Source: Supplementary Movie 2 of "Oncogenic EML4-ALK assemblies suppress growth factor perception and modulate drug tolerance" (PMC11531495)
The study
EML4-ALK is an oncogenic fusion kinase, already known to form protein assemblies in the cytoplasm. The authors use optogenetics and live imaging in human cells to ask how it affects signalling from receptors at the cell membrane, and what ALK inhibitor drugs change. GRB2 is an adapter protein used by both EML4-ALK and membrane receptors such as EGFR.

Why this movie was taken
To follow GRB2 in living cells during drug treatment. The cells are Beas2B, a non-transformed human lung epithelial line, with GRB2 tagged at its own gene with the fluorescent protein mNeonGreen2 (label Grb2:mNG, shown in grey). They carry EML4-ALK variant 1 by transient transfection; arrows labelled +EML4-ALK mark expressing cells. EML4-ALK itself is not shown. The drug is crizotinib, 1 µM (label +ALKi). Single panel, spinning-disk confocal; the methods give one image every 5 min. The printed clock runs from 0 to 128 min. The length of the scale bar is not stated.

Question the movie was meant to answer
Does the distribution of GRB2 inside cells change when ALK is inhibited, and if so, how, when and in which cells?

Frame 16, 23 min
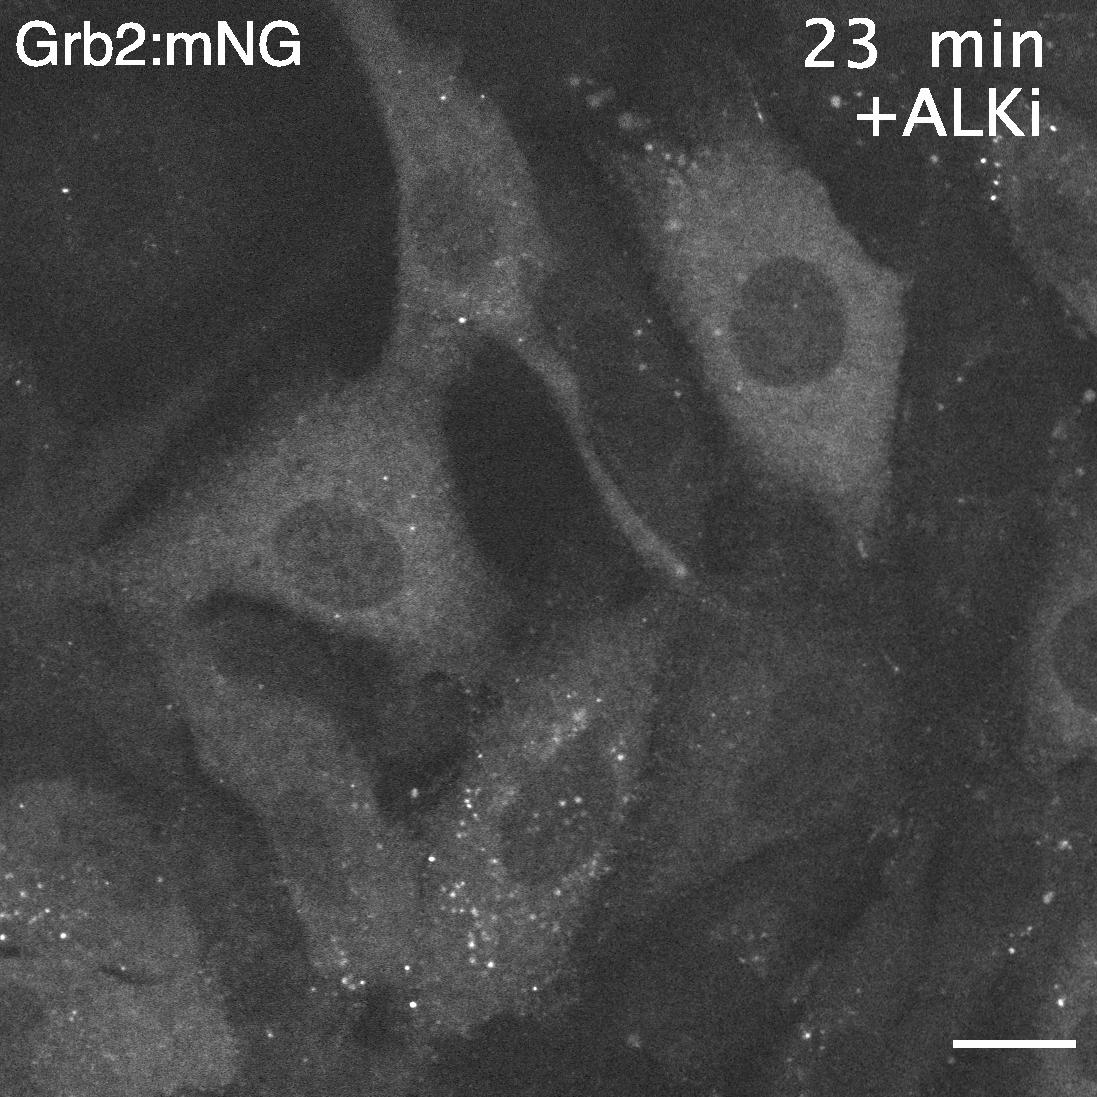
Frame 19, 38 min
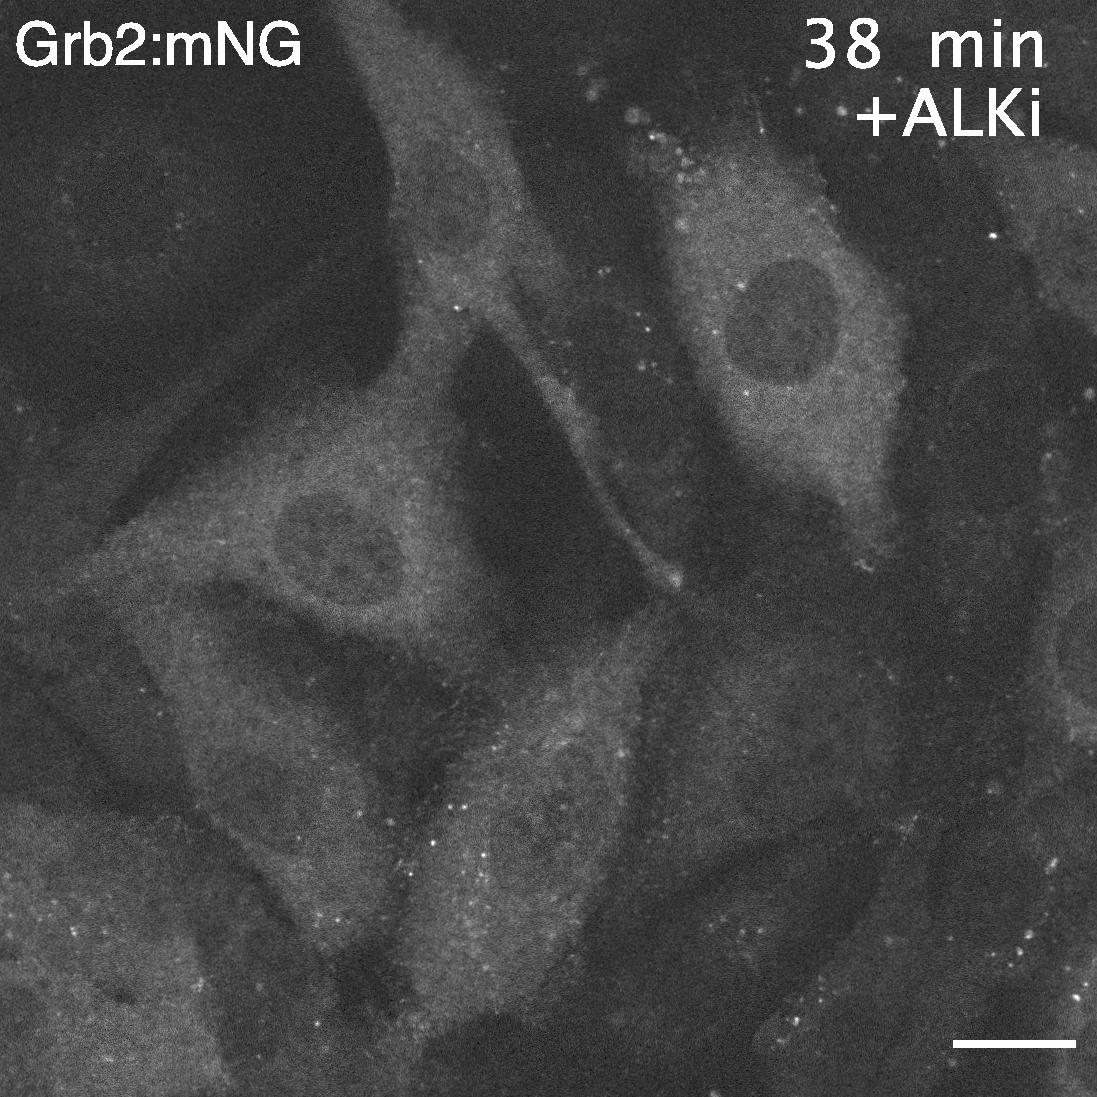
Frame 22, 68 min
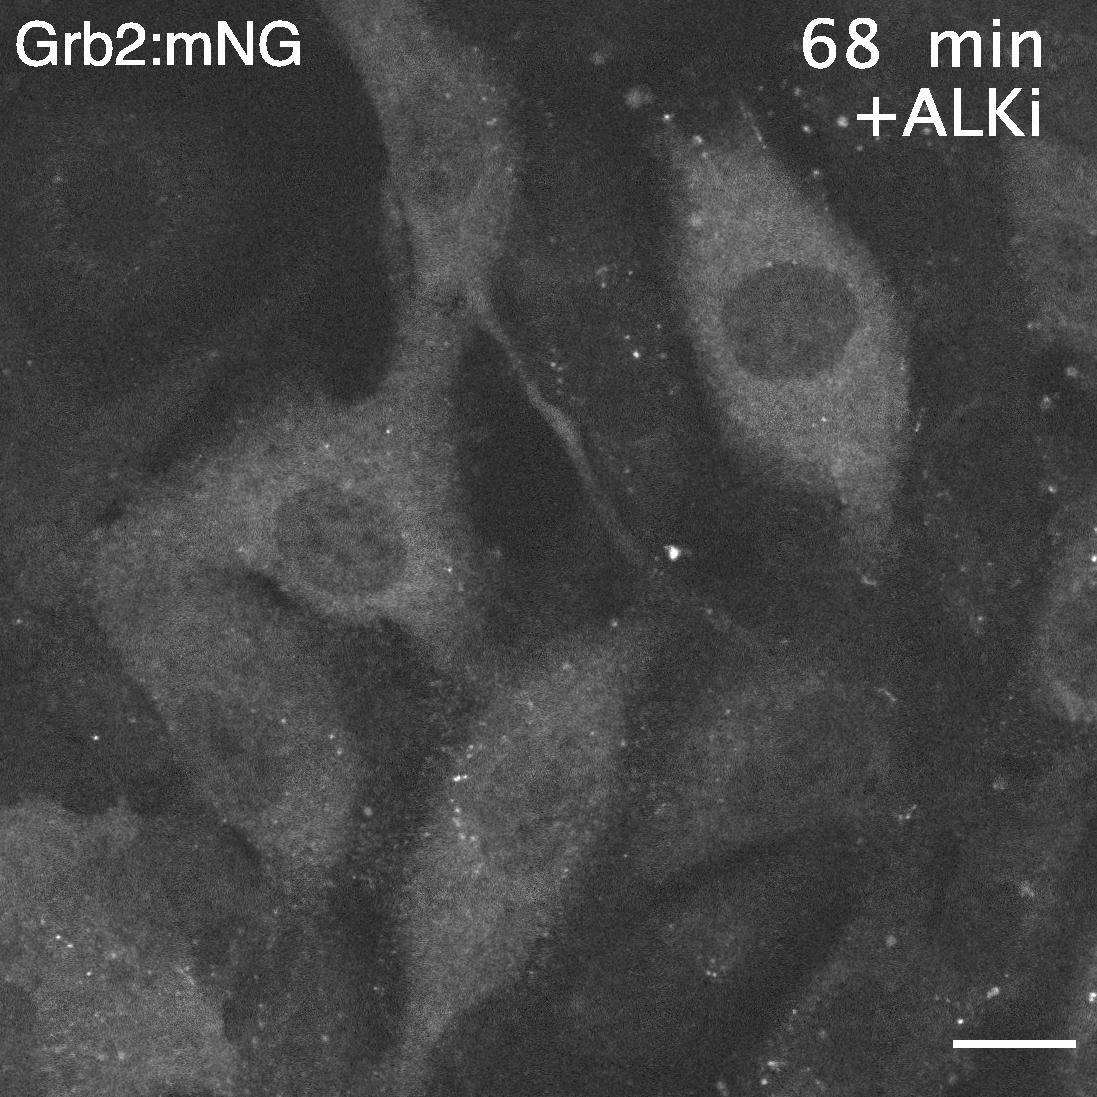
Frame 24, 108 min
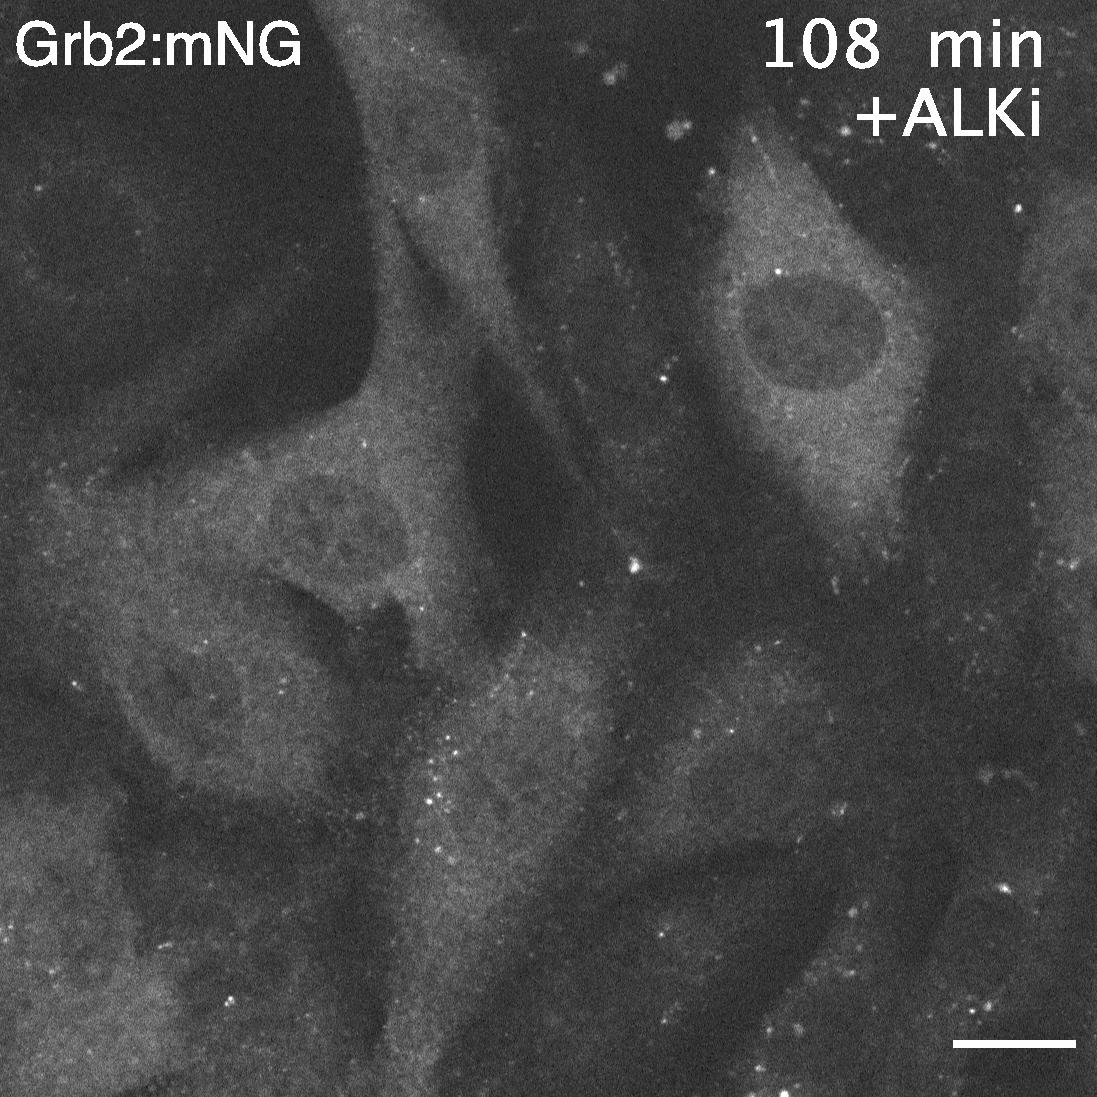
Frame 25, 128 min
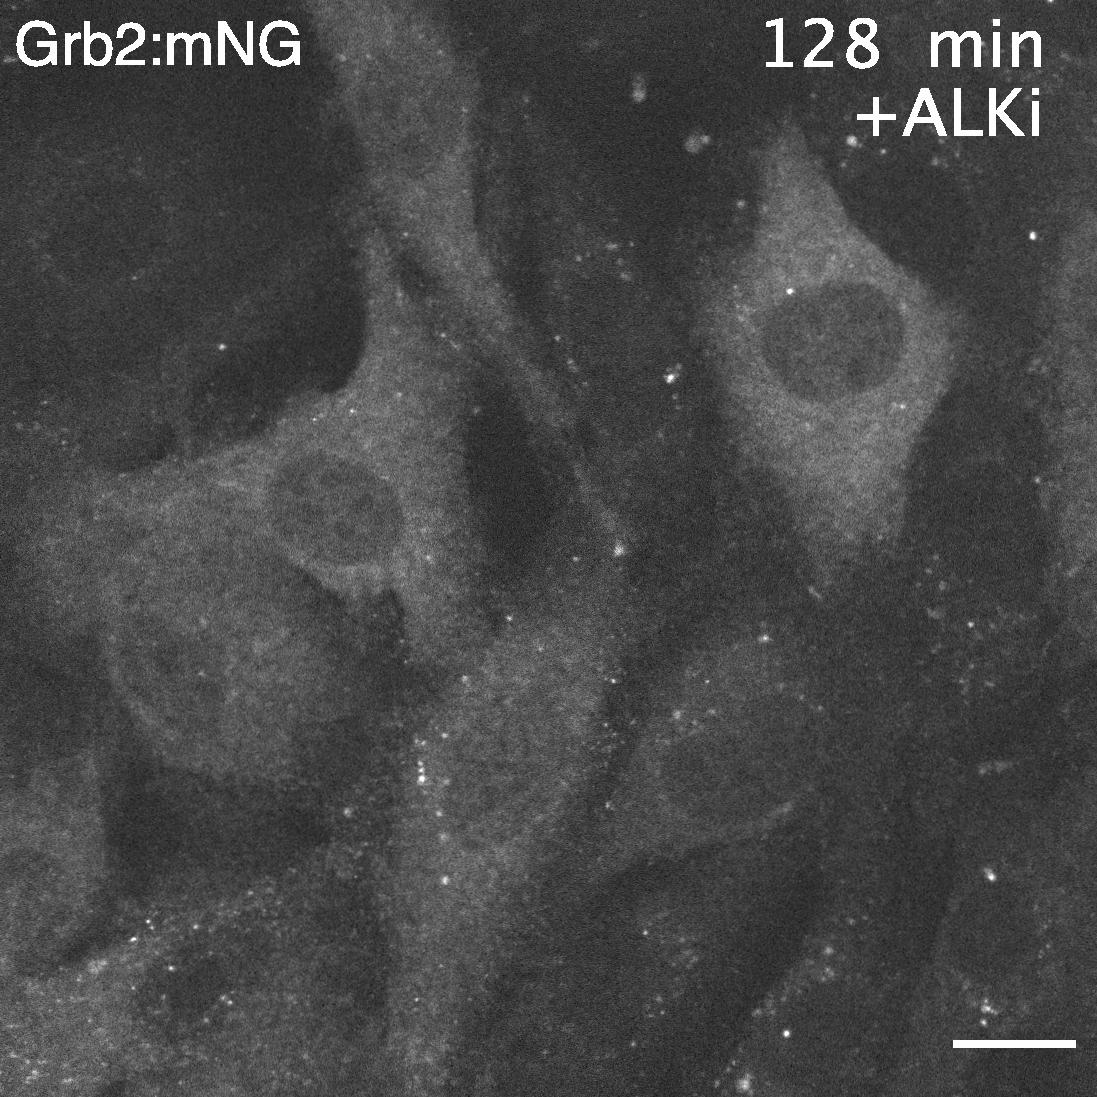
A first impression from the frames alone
A small residual set of GRB2 puncta stays on one side of the cell for about 90 min. Seen: puncta over the nucleus and most of the cytoplasm disappear, but roughly a dozen remain along one flank from 38 min, rearrange, and are partly lined up in a row at 128 min. The cell's original puncta were much more widely spread. Known: active EGFR on endosomes can hold GRB2. Inference: this is a second pool, either endosomes, contact-site structures on the side facing the neighbour, or drug-resistant assemblies. The one-sided placement is hard to explain if survivors are a random remainder, although a tilted cell or focal plane could select one side.

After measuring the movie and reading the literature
A few GRB2 spots outlast ALK inhibition, one-sided
In one of the two marked EML4-ALK cells, 13 to 18 of about 100 GRB2 spots remained from 38 to 128 minutes on the movie clock, after an ALK-blocking drug dissolved the rest, and from about 68 minutes they lay mostly in the cytoplasm between the nucleus and one edge.

First, what is missing. There is no EML4-ALK channel, organelle marker, z-stack or untagged cell, so the nature of the spots cannot be tested here. And the pattern is in one of two marked cells: the upper one drops from 29-30 spots to 0-4.

In the lower cell the observation holds. Spots fall from 103 to 22 by 33 min on the clock, then 13-18 remain at all seven time points from 38 to 128 min without further loss of peak contrast. Sliding the same outline across the field shows that this is more than ordinary background at most times, although 1.9% of positions equal it at 128 min and the bright subset is unremarkable at 68 min.

The sidedness is real but later and simpler than first described. The nucleus lies to the right, leaving more cytoplasm on the left. Counting only cytoplasmic spots, and comparing with the cytoplasmic spots present before drug, there is no reliable bias at 33-43 min, a weak one at 48-68 (14/17, 12/14) and a clear one at 88-128 (16/16, 16/17, 12/13). The spots sit between nucleus and left edge, 22-30 px inside it. The neighbour has moved off by 68 min, so a contact site is unlikely. The row at 128 min is only four or five spots.

Two old spots fade in place while flank spots stay bright to 48 min, which hints at two pools; but a right-edge spot also stays bright, and the 20-min gaps break tracking. I first thought a focal change explained the bias. A better measure of the nucleus did not support that, and I withdraw it as evidence.

My leading account is remnants or products of the assemblies lying in the wider cytoplasm beside the nucleus (about 45%). Drug-insensitive lysosomal or autofluorescent spots, present in unmarked cells too, come next (about 25%); receptor endosomes (about 15%) lack support, as no GRB2 rise is seen at the cell edge; chance and geometry alone about 12%. All are inferences.

The paper states that EML4-ALK condensates shrink but persist under crizotinib, and several single-cell traces in Fig 4H stay above zero. Earlier work in tagged Beas2B cells found heterogeneous, partly autophagy-controlled granules. A remainder is therefore expected. What I did not find in print is the late one-sided placement, in one cell. The S5 and S8 images could not be opened. Tagged EML4-ALK with LAMP1/EEA1 in z-stacks, in many cells, would decide.

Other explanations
1. Drug-insensitive lysosomal/autofluorescent spots beside the nucleus, unmasked when condensates dissolve, about 25%. For: similar spots in unmarked and dim cells throughout (50-82 elsewhere; 9-22 with contrast >=50), and a stray spot beside the cell persists from 0 to 128 min, contrast 60, dipping to 36, then 55. Against: equal-shaped areas rarely hold as many.
2. Separate GRB2 pool on receptor-bearing endosomes, about 15%. For: paper infers restored receptor access; flank spots do not fade by 48 min. Against: no EGF, no edge rise (10-px edge/core 0.87-0.91 throughout 28-128 min), not in the other marked cell.
3. Chance remainder shaped by cell geometry alone, about 12%. For: P 0.10-0.34 at 33-43 min and about 0.04 at 48-68 after nuclear correction; only one cell. Against: 16/16, 16/17, 12/13 at 88-128 min.
4. Changed focal plane. My first measure, a falling nuclear contrast, used misplaced nuclear circles. Searching for the darkest interior patch gives 0.86 at 28 min and 0.87-0.91 at 38-128, and the nucleus stays visible. Little support; not excluded without a z-stack; counted inside the others.
5. Contact site facing the neighbour, below 3%: spots are 22-30 px inside the edge, and the neighbour has separated by 68 min.
6. Noise or display artefact, below 2%.

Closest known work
Nearest: PMC11531495 (opened; source): same cells, drug and GRB2 release; persistence of EML4-ALK assemblies and a small GRB2 remainder in some cells of Fig 4H. Left as new: only the sidedness and the plateau beyond 65 min, in one cell. PMC8127962 (opened in passages; Cell 2021): Beas2B with mNG2-tagged endogenous GRB2 and EML4-ALK; 24 h crizotinib substantially reduces adaptor recruitment; heterogeneous mostly solid-like granules; autophagic control of a subset; no live drug course in the passages read. PMC8647013 (opened in passages; EMBO Rep 2021): V1 foci solid-like; ceritinib and lorlatinib dissolve foci; crizotinib not in its compound table. PMC11828472 (opened in passages): endosomal VAV2, contrasted with the EGFR-Grb2-SOS-Ras axis. PMC8113584, PMC6315953, PMC5590147: search results only.

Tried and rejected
Focal-plane evidence from nuclear contrast: withdrawn, circles misplaced. Side bias at 33-43 min: lost after nuclear correction. Threshold 10: bias lost in noise, dark peaks about half as many as bright or more; thresholds 14 and 18: left-third test fails at 128 min (P 0.09 and 0.15) because fine spots at the right outline enter. Automatic tracking of the stray spot jumped objects; re-measured at hand-read positions. Tracks of two neighbouring flank spots merged, and the nuclear track (560,805) jumped between 23 and 18 min; neither is used. Upper marked cell: no repeat.

